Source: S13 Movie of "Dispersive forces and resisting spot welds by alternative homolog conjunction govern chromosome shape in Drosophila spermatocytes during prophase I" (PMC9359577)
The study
The authors film live Drosophila melanogaster spermatocytes, released from dissected testes, carrying normal or rearranged chromosomes, and examine how chromosomes are arranged before and during the first meiotic division (meiosis I).

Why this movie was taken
It follows one spermatocyte heterozygous for T(2;3)Eip74EF1, a reciprocal exchange between chromosomes 2 and 3. The four chromosomes involved are expected to pair as one linked group (quadrivalent). Green: Cid-EGFP (centromeres); magenta: His2Av-mRFP (chromatin). Coloured spheres are added centromere tracking marks: red, chrX and chrY; green, chr4; yellow and blue, chr2 and chr3 (telling chr2 from chr3 may not be error-free). White lines in the last frame appear to be tracks. The 3D view is rotated at some time points, so that motion is not cell movement. Single panel; spinning-disc stacks of 46 planes, 0.5 µm apart, every 45 s or about 10 s (which is not stated). Printed clock 0:00:00 to 1:04:07, apparently h:min:s. No scale bar. Magenta display was adjusted over time.

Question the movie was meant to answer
How are the chromosomes and their centromeres arranged, and how do they move, during meiosis I in this cell?

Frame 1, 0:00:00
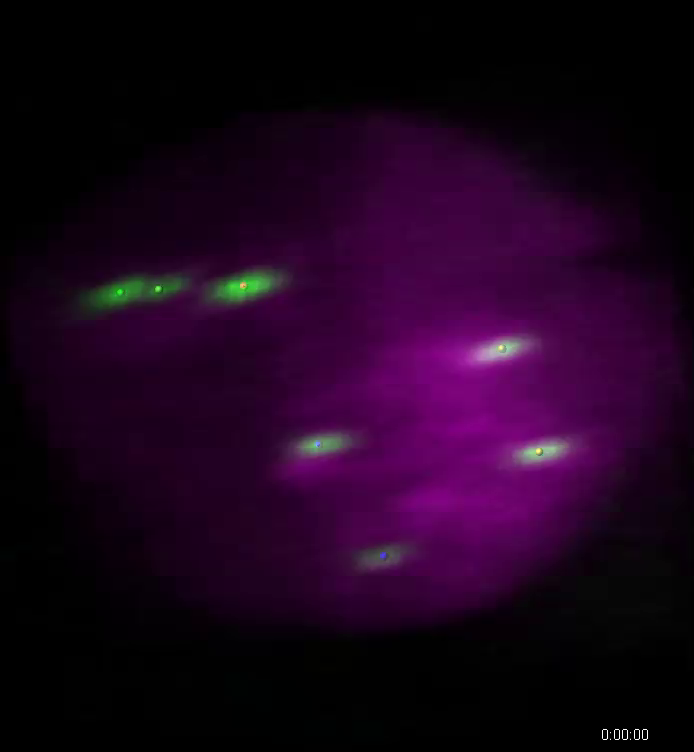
This is a primary spermatocyte preparing to halve its chromosome number. Drosophila males lack crossovers, and other work shows that conjunction proteins such as SNM, MNM and UNO hold homologs together until anaphase I; X and Y pair mainly through rDNA. Normally, each bivalent then bi-orients on the spindle, its two centromere units pulled toward opposite poles. Here, the exchange between chromosomes 2 and 3 should link four chromosomes into one quadrivalent, so the experiment probes how four centromere units share two poles.

The cell is probably still in late prophase I: His2Av fills a broad, rounded nucleus with weak, diffuse signal, with no compact chromosomes yet. The four Cid foci assigned to chr2 and chr3 are well apart but lie around the same His2Av-richer region, as expected if the translocated chromosomes occupy one shared territory, though diffuse chromatin cannot prove physical linkage. Each focus presumably contains two sister centromeres, so homologous centromeres are already separate even if the arms remain joined. The chr4 centromeres lie close together near a sex-chromosome focus across the nucleus, where chromatin is faint. Only one sex-chromosome mark is distinct, so X and Y centromeres may be together or overlap in this view. The foci's shared elongation probably reflects poorer axial resolution.

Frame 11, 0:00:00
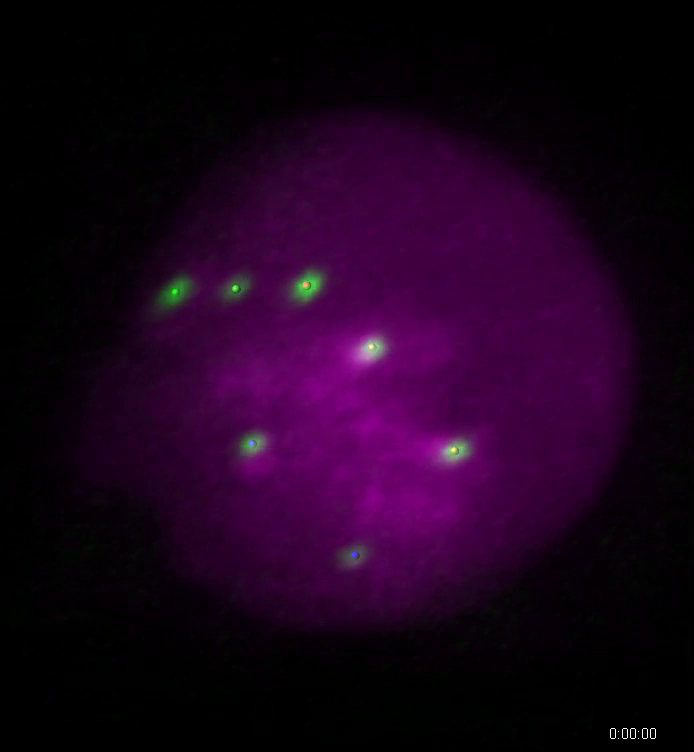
No biological time passes here: the clock stays at 0:00:00 and only the viewing angle turns, so the changed spacings reveal the nucleus's 3D layout rather than centromere movement. The spermatocyte still looks like late prophase I, with diffuse His2Av.

The four Cid foci assigned to chr2 and chr3 remain apart around one patchy chromatin-rich region from this second angle too. This makes chance overlap in projection less likely and fits a shared quadrivalent territory, though it still does not prove linkage. Brighter His2Av beside some of these foci is probably pericentromeric heterochromatin.

The two chr4 centromeres are now clearly separate, so their earlier closeness was partly projection. Only one sex-chromosome focus appears from either angle, so one focus must hold more than one centromere pair, or one is unmarked. Which focus it is remains open: the brighter chr4-marked focus carries well over one and a half times the Cid signal of its partner, so a hidden sex-chromosome centromere could lie there as easily as with the marked one. The foci look rounder, supporting the earlier view that their elongation was optical.

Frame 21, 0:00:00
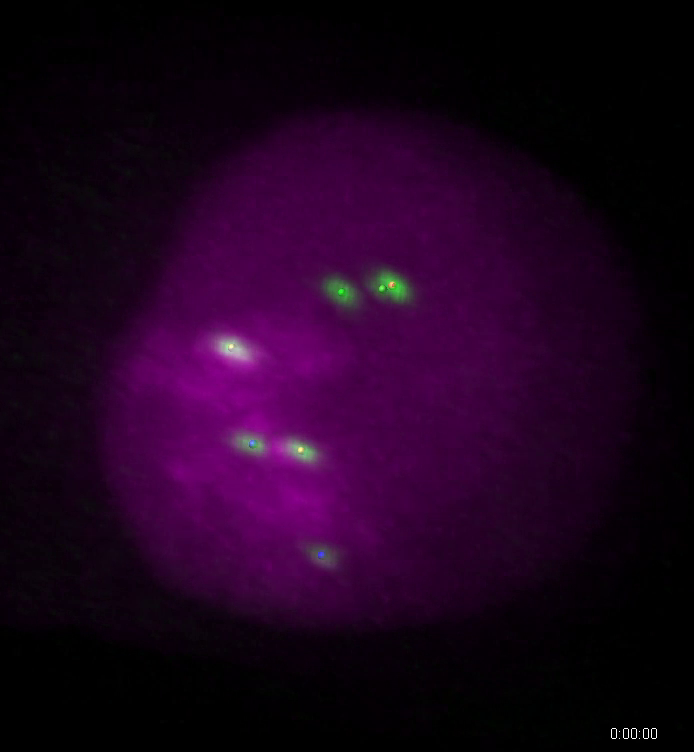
The spermatocyte does not change here: the clock stays at 0:00:00 and the view keeps turning, so the shifting spacings again show depth, not centromere movement.

Seen from this side, the patchy His2Av-rich chromatin occupies one flank of the nucleus, near its edge, with all four chr2 and chr3 centromeres in or beside it. The large remainder has only weak, even His2Av signal. Normal spermatocytes instead keep chr2 and chr3 in two separate territories, with a third for X–Y and usually chr4 (PMC8559962). A single large autosomal territory therefore strengthens the case for a chr2–chr3 quadrivalent, though two adjacent territories could still look alike.

Dense His2Av stays with one focus of the yellow-marked pair at each angle, and a smaller patch with the other. These associations are therefore probably real pericentromeric heterochromatin, perhaps shared by homologs. One chr4 centromere now nearly overlaps the sex-chromosome focus only in projection, since the earlier view separated them. A second sex-chromosome focus still does not appear, so the missing centromere lies within one of the visible foci or is unmarked.

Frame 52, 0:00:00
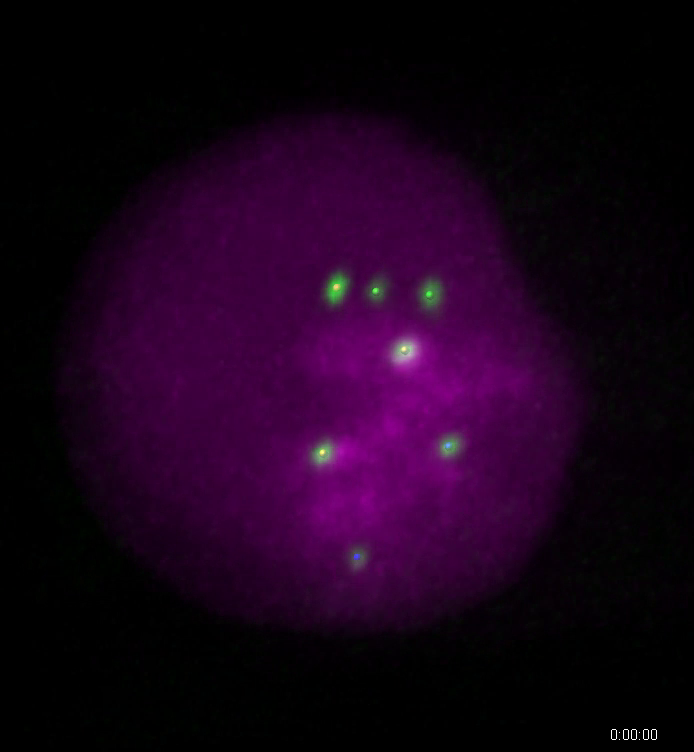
The spermatocyte is still at one instant, since the clock stays at 0:00:00 and only the viewpoint turns, so none of the shifting spacings is centromere transport.

The added angles sharpen the late-prophase layout. The four chr2 and chr3 centromeres stay around the same patchy His2Av region, mostly at its margins with chromatin between them. That is what four centromeres spread around one linked chromosome group would look like, though separate neighbouring bivalents could give the same pattern. The sex-chromosome and chr4 centromeres now appear close to one yellow-marked focus, but from the side they lay well across the nucleus, so this closeness is projection.

All seven Cid foci are now resolved, one fewer than eight separate homologous centromeres. In normal spermatocytes a seven-focus stage is usual: X and Y are already apart and the last pair to part, near envelope breakdown, is chr4 (PMC8559962). The marks here, two chr4 and one sex chromosome, do not match that order, so one focus is probably composite or misassigned. Brightness does not settle it. The sex-chromosome focus is only about 1.3 times the brighter chr4 focus and similar to a yellow-marked one, while that chr4 focus is nearly twice its partner.

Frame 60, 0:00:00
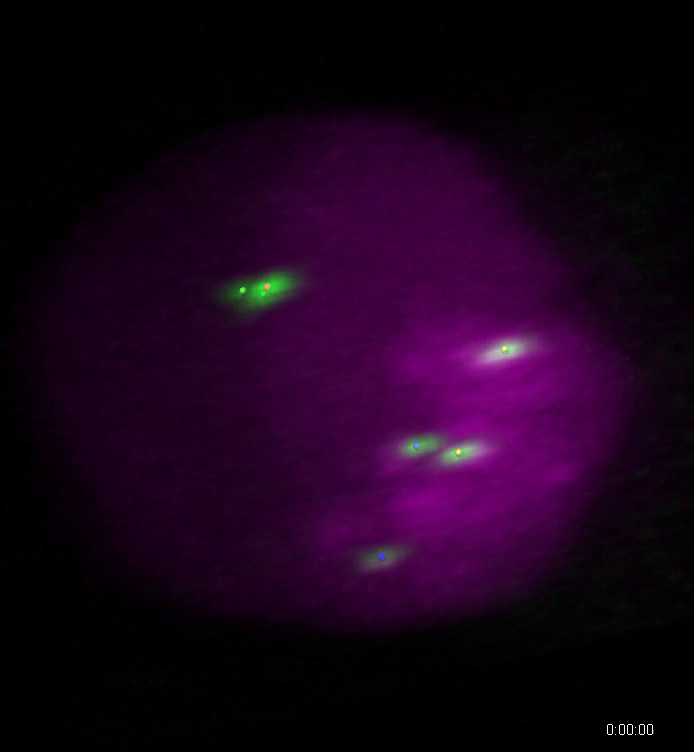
The spermatocyte itself does nothing new here: the clock stays at 0:00:00, and the crossing of one yellow- and one blue-marked centromere is a viewing effect, not pairing or transport.

This angle does separate two neighbourhoods in the nucleus. The four chr2 and chr3 centromeres remain in or beside the His2Av-rich chromatin toward one edge, still consistent with a shared quadrivalent territory. The sex-chromosome focus and both chr4 centromeres lie together across a chromatin-poor gap, confirming that their apparent closeness to a yellow-marked focus was projection. Because these three stay fairly close in both views, they probably share a real, loose neighbourhood. Other work finds that chr4 often associates with the X–Y territory, near the nucleolus, which is not labelled here.

One yellow-marked centromere keeps its strong His2Av overlap through the turn, supporting real pericentromeric heterochromatin. No compact chromosomes are visible, so late prophase I still fits.

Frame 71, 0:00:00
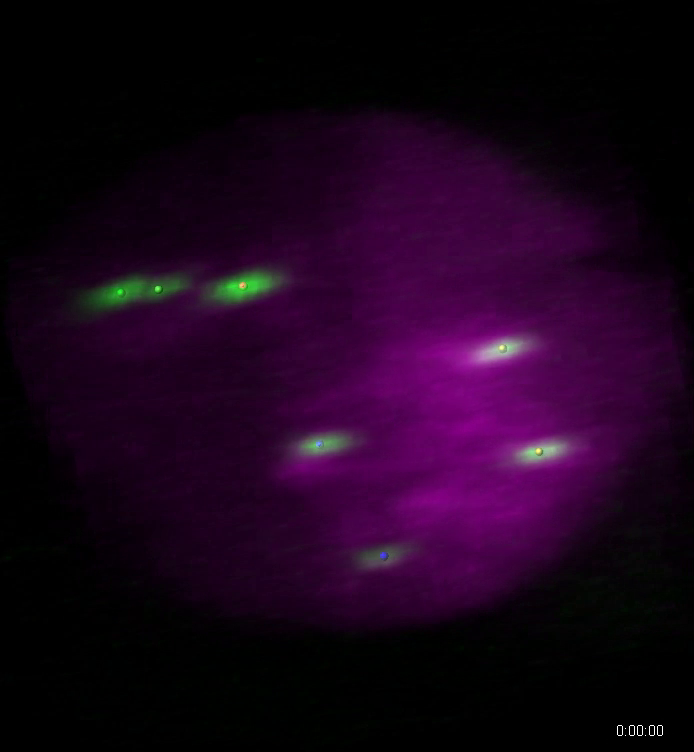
The spermatocyte is still at a single instant: the clock stays at 0:00:00 and only the viewpoint turns, so no centromere has moved.

The chr2 and chr3 centromeres that nearly touched in the last view now lie far apart with His2Av-rich chromatin between them, confirming that they were not paired there. All four chr2 and chr3 centromeres sit around the margins of this patchy chromatin, which looks broader from here, as a territory flattened against the nuclear edge would when seen more face-on. One linked quadrivalent could spread its centromeres this way, but adjacent bivalents could too.

Across the chromatin-poor gap, the sex-chromosome focus separates from both chr4 centromeres, so their tight cluster was partly projection. They still lie closer to each other than to the chr2–chr3 group, so a loose neighbourhood remains plausible. The sex-chromosome focus stays single through the whole turn, so the second sex-chromosome centromere lies within one of these three foci or is unmarked.

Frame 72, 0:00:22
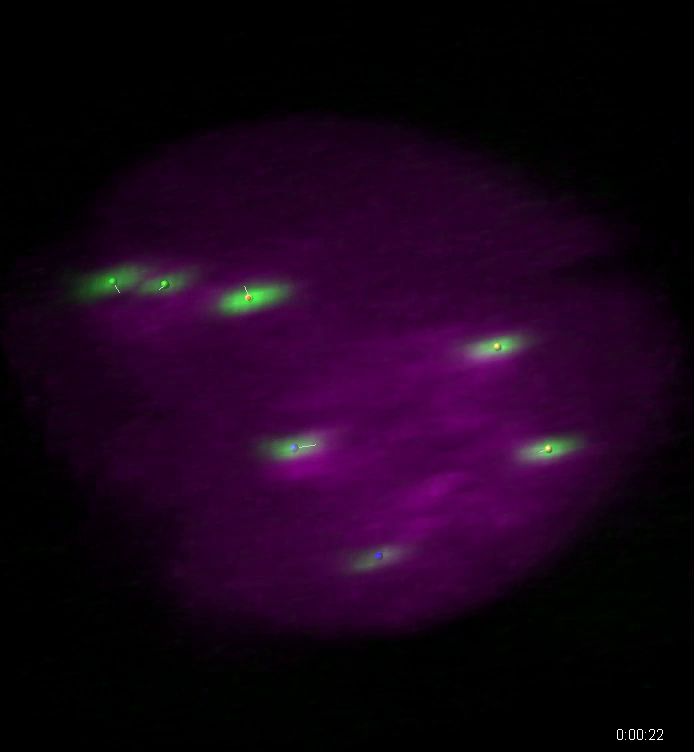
Real time now passes, and the spermatocyte's centromeres turn out to be mobile within the nucleus. The view has not turned, because the short tracks lead back to each focus's earlier position. One blue-marked centromere shifts most, away from the chr2–chr3 group's centre, while its partner and the yellow-marked pair barely move. The two chr4 centromeres separate slightly as the sex-chromosome focus moves another way. Such differing directions argue against whole-nucleus drift or pulling toward two poles. They fit local chromatin jostling, though one step cannot tell random from directed motion. A pull relayed through the envelope is unlikely: in normal spermatocytes before envelope breakdown, centromeres lie 0.5–3.5 µm inside the lamina and move slowly (PMC8559962).

All four chr2 and chr3 centromeres remain around the same His2Av-rich region, so any linkage leaves them room to move individually. His2Av is dimmer overall, probably a display change, so the weaker overlap at one yellow-marked centromere need not mean lost heterochromatin. With no compact chromosomes, late prophase I still fits.

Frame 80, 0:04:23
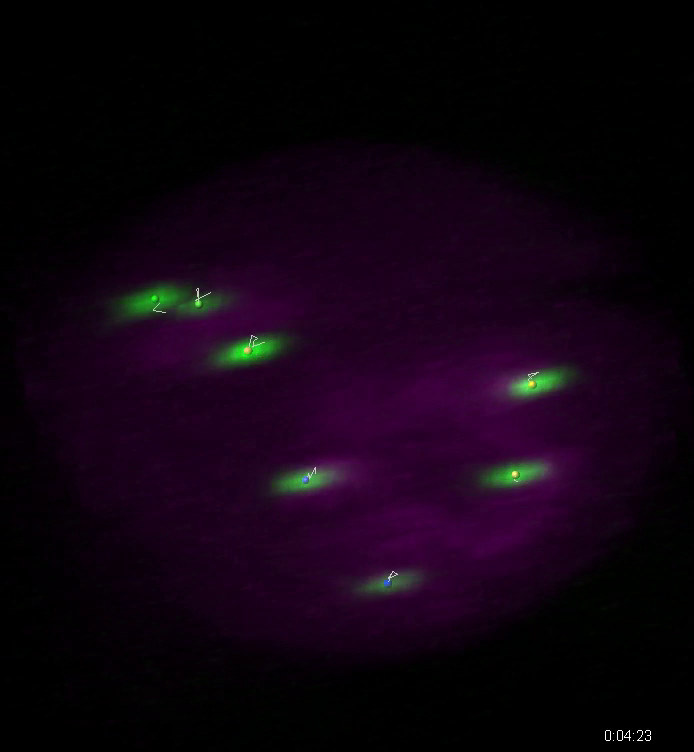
The spermatocyte's centromeres keep wandering locally without being sorted toward poles, which settles the question left by the single earlier step. Their short tracks repeatedly bend and double back, as expected for constrained chromatin motion rather than sustained spindle pulling. One shared step, near 2:52, carries all seven Cid foci roughly the same way. With the nuclear outline ending up shifted similarly, this is probably drift of the nucleus or cell.

Beyond that drift, the two yellow-marked centromeres move in opposite lateral directions and end slightly closer together, while the two blue-marked ones nearly keep their spacing. All four stay around the same chromatin region, so the proposed chr2–chr3 territory persists for four minutes, still without proving linkage. The chr4 centromeres and the single sex-chromosome focus also remain neighbours as they shift, supporting a loose association.

His2Av fades across the whole nucleus, probably through display adjustment or bleaching. No compact chromosomes appear, so late prophase I still fits.

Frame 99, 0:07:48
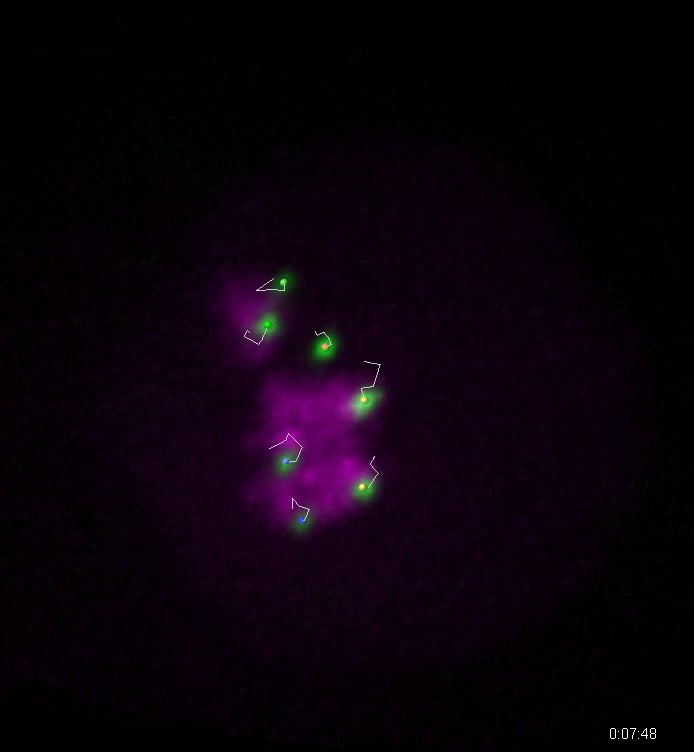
The spermatocyte is now condensing its chromosomes, a step from late prophase I towards prometaphase I. From about 4:53 the faint His2Av patches sharpen, and by 7:23, before the view turns, they form one compact mass bearing all four chr2 and chr3 centromeres. The blue-marked centromeres draw inward, their spacing falling by about a third, while the yellow-marked pair keeps its spacing. Condensin-driven compaction probably shortens the chromosome arms and reels in their centromeres. The shared mass strengthens the case for a quadrivalent, though closely packed bivalents remain possible.

The centromeres stay at the mass's margins, yellow-marked on one side and blue-marked on the other. The group makes a joint shift by 7:48, hinting at mechanical coupling. The final narrowing is only rotation.

A smaller mass, probably X–Y chromatin, sits beside the chr4 centromeres, with the sex-chromosome focus outside it from this angle. One chr4-marked focus is now as bright as the sex-chromosome focus and more than twice its partner, so the missing sex-chromosome centromere may be hidden there. Diffuse nuclear His2Av fades while the chromosomes brighten, so a simple display change cannot explain it. The nuclear outline is still distinct, so the envelope probably still holds.

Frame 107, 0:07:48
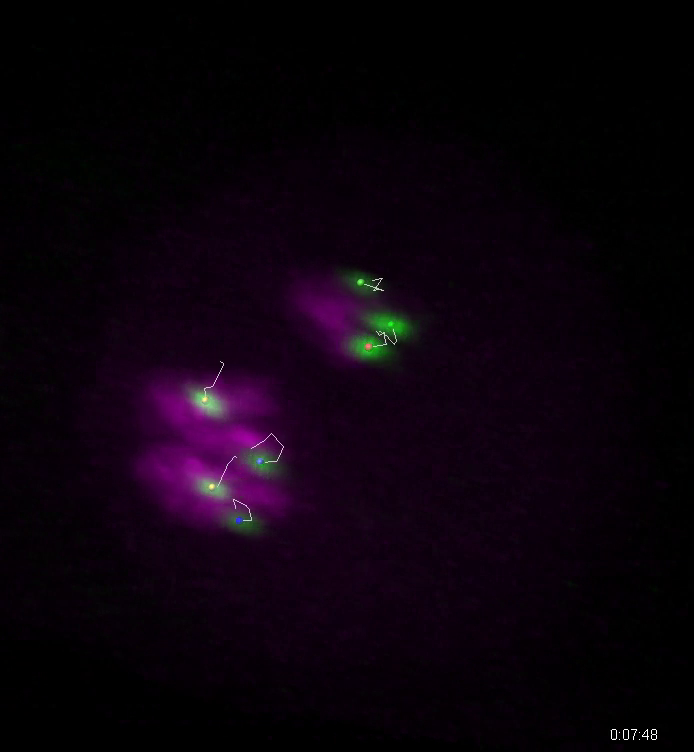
The spermatocyte is held at one instant while only the viewpoint turns, so its condensing chromosomes have not moved. This angle refines the earlier "one compact mass": the chr2–chr3 chromatin has two lobes joined by a His2Av-rich strand. The upper lobe carries one yellow-marked centromere and the lower one the other, with a blue-marked centromere at the margin of the lower lobe and another beside the strand. A quadrivalent whose translocated arms bridge two condensing halves would look like this, but two touching bivalents could too.

The yellow-marked centromeres lay at the mass's edge before and cross its face now, while the blue-marked ones are now at an edge, supporting peripheral centromeres. A clear gap separates the smaller, probably X–Y mass, so condensation has left distinct chromosome groups. Its nearness to the sex-chromosome focus here is partly projection, since the previous angle showed them apart. That centromere may sit on extended chromatin too faint to see.

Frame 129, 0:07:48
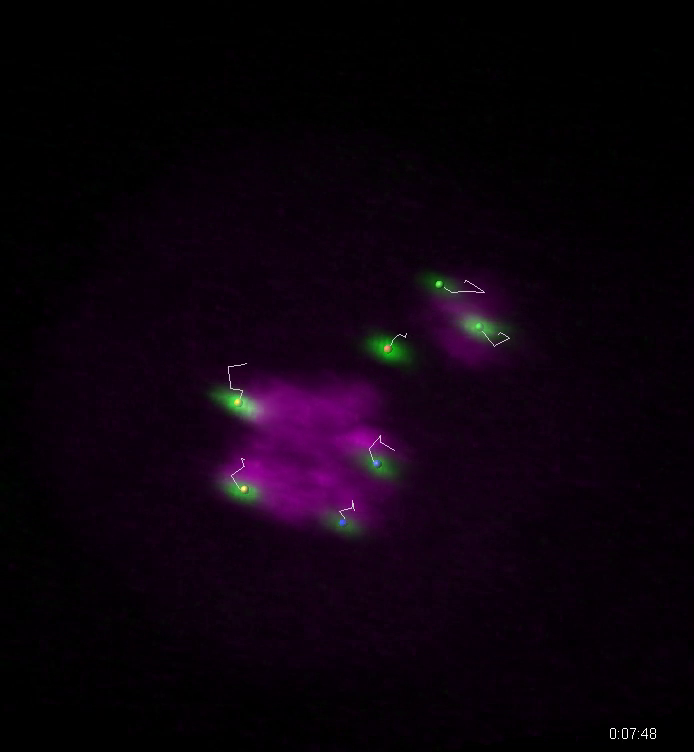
The spermatocyte stays at one instant while only the viewpoint turns, so the changing spacings are again depth rather than transport.

From here the condensing chr2-chr3 chromatin reads as one nearly continuous mass with a centromere near each corner, the yellow-marked pair on one side and the blue-marked pair on the other. The cleft between the two lobes largely closes, so their separation depends on angle. This fits a single linked quadrivalent with four outward-facing centromeres, but overlapping bivalents are not excluded. If the marks are right, homologous centromeres share a side, an arrangement that would still need resolving before they could bi-orient. No spindle is labelled, so attachment cannot be judged.

The sex-chromosome focus now stands clear of both masses, while one chr4 focus overlaps the smaller one. A tiny chr4 could easily lack visible chromatin, but X and Y should not. Either this centromere is on stretched, faint chromatin, or the chr4 and sex-chromosome assignments deserve caution.

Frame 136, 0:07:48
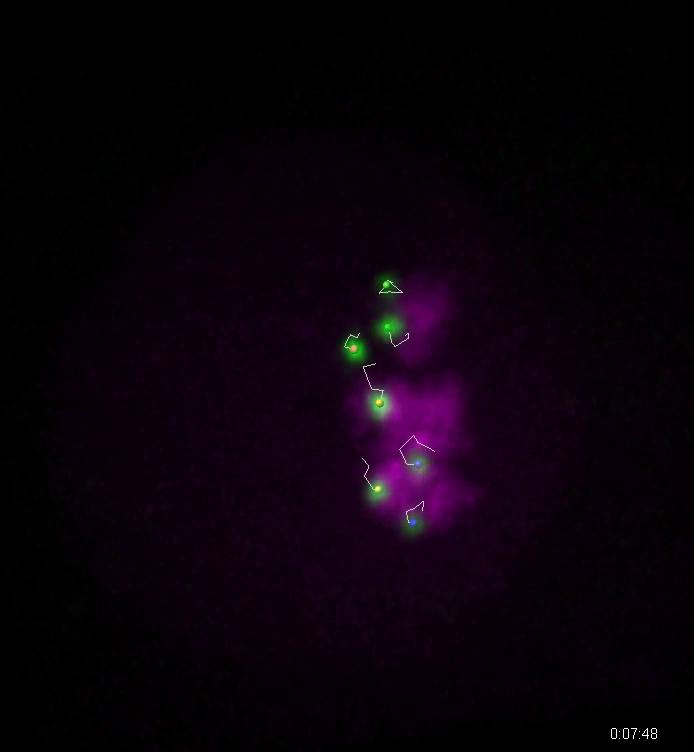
The spermatocyte stays at one instant while only the viewpoint turns, so the centromeres' apparent gathering into a column is not congression or transport.

This angle instead shows that the centromeres are biased toward one face of the condensing chromatin. The yellow-marked pair lies at or near that face of the chr2–chr3 mass, with the blue-marked pair a little farther in, while the bulk of the His2Av signal extends away on the opposite side. My picture of four outward-facing centromeres therefore needs softening. The Cid foci look round here, so poor axial resolution probably does not create the offset. The shared facing is unlikely to be a microtubule pull: the nuclear outline is still distinct, and in normal spermatocytes microtubules enter the nucleus only three to five minutes after envelope breakdown (PMC5957430). It more probably reflects how the prophase territory folded as it condensed.

The chr4 focus that overlapped the smaller mass now sits at its edge, so that overlap was at least partly projection. The sex-chromosome focus remains off compact chromatin, leaving its assignment uncertain. A shallow cleft reappears between the still-connected chr2–chr3 lobes, consistent with a quadrivalent but not proof.

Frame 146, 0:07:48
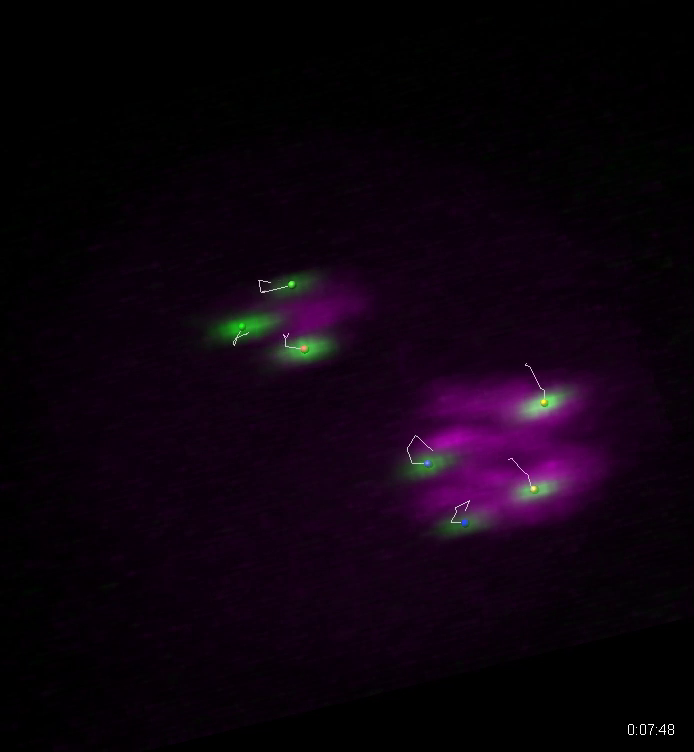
The spermatocyte is still held at 0:07:48. All seven centromeres keep their heights while only their lateral spacing changes, so this is a turn of the view, and nothing is separating toward poles.

The side-on depth now exposed shows the chr2–chr3 chromatin as one broad condensing mass, with the yellow-marked centromeres toward its outer flank and the blue-marked pair on the flank nearer the other group. The column in the last view was projection. The bias I described toward one face can stand, but the centromeres are spread across that face, as expected if they keep the layout of a broad prophase territory. A linked quadrivalent with its centromere pairs apart fits, though this view stretches signal along the optical axis and could hide a gap between bivalents.

The chr4 and sex-chromosome foci surround the smaller mass, well separated from the quadrivalent candidate. That supports a distinct X–Y–chr4 neighbourhood, but the sex-chromosome focus's apparent contact with this chromatin is partly projection.

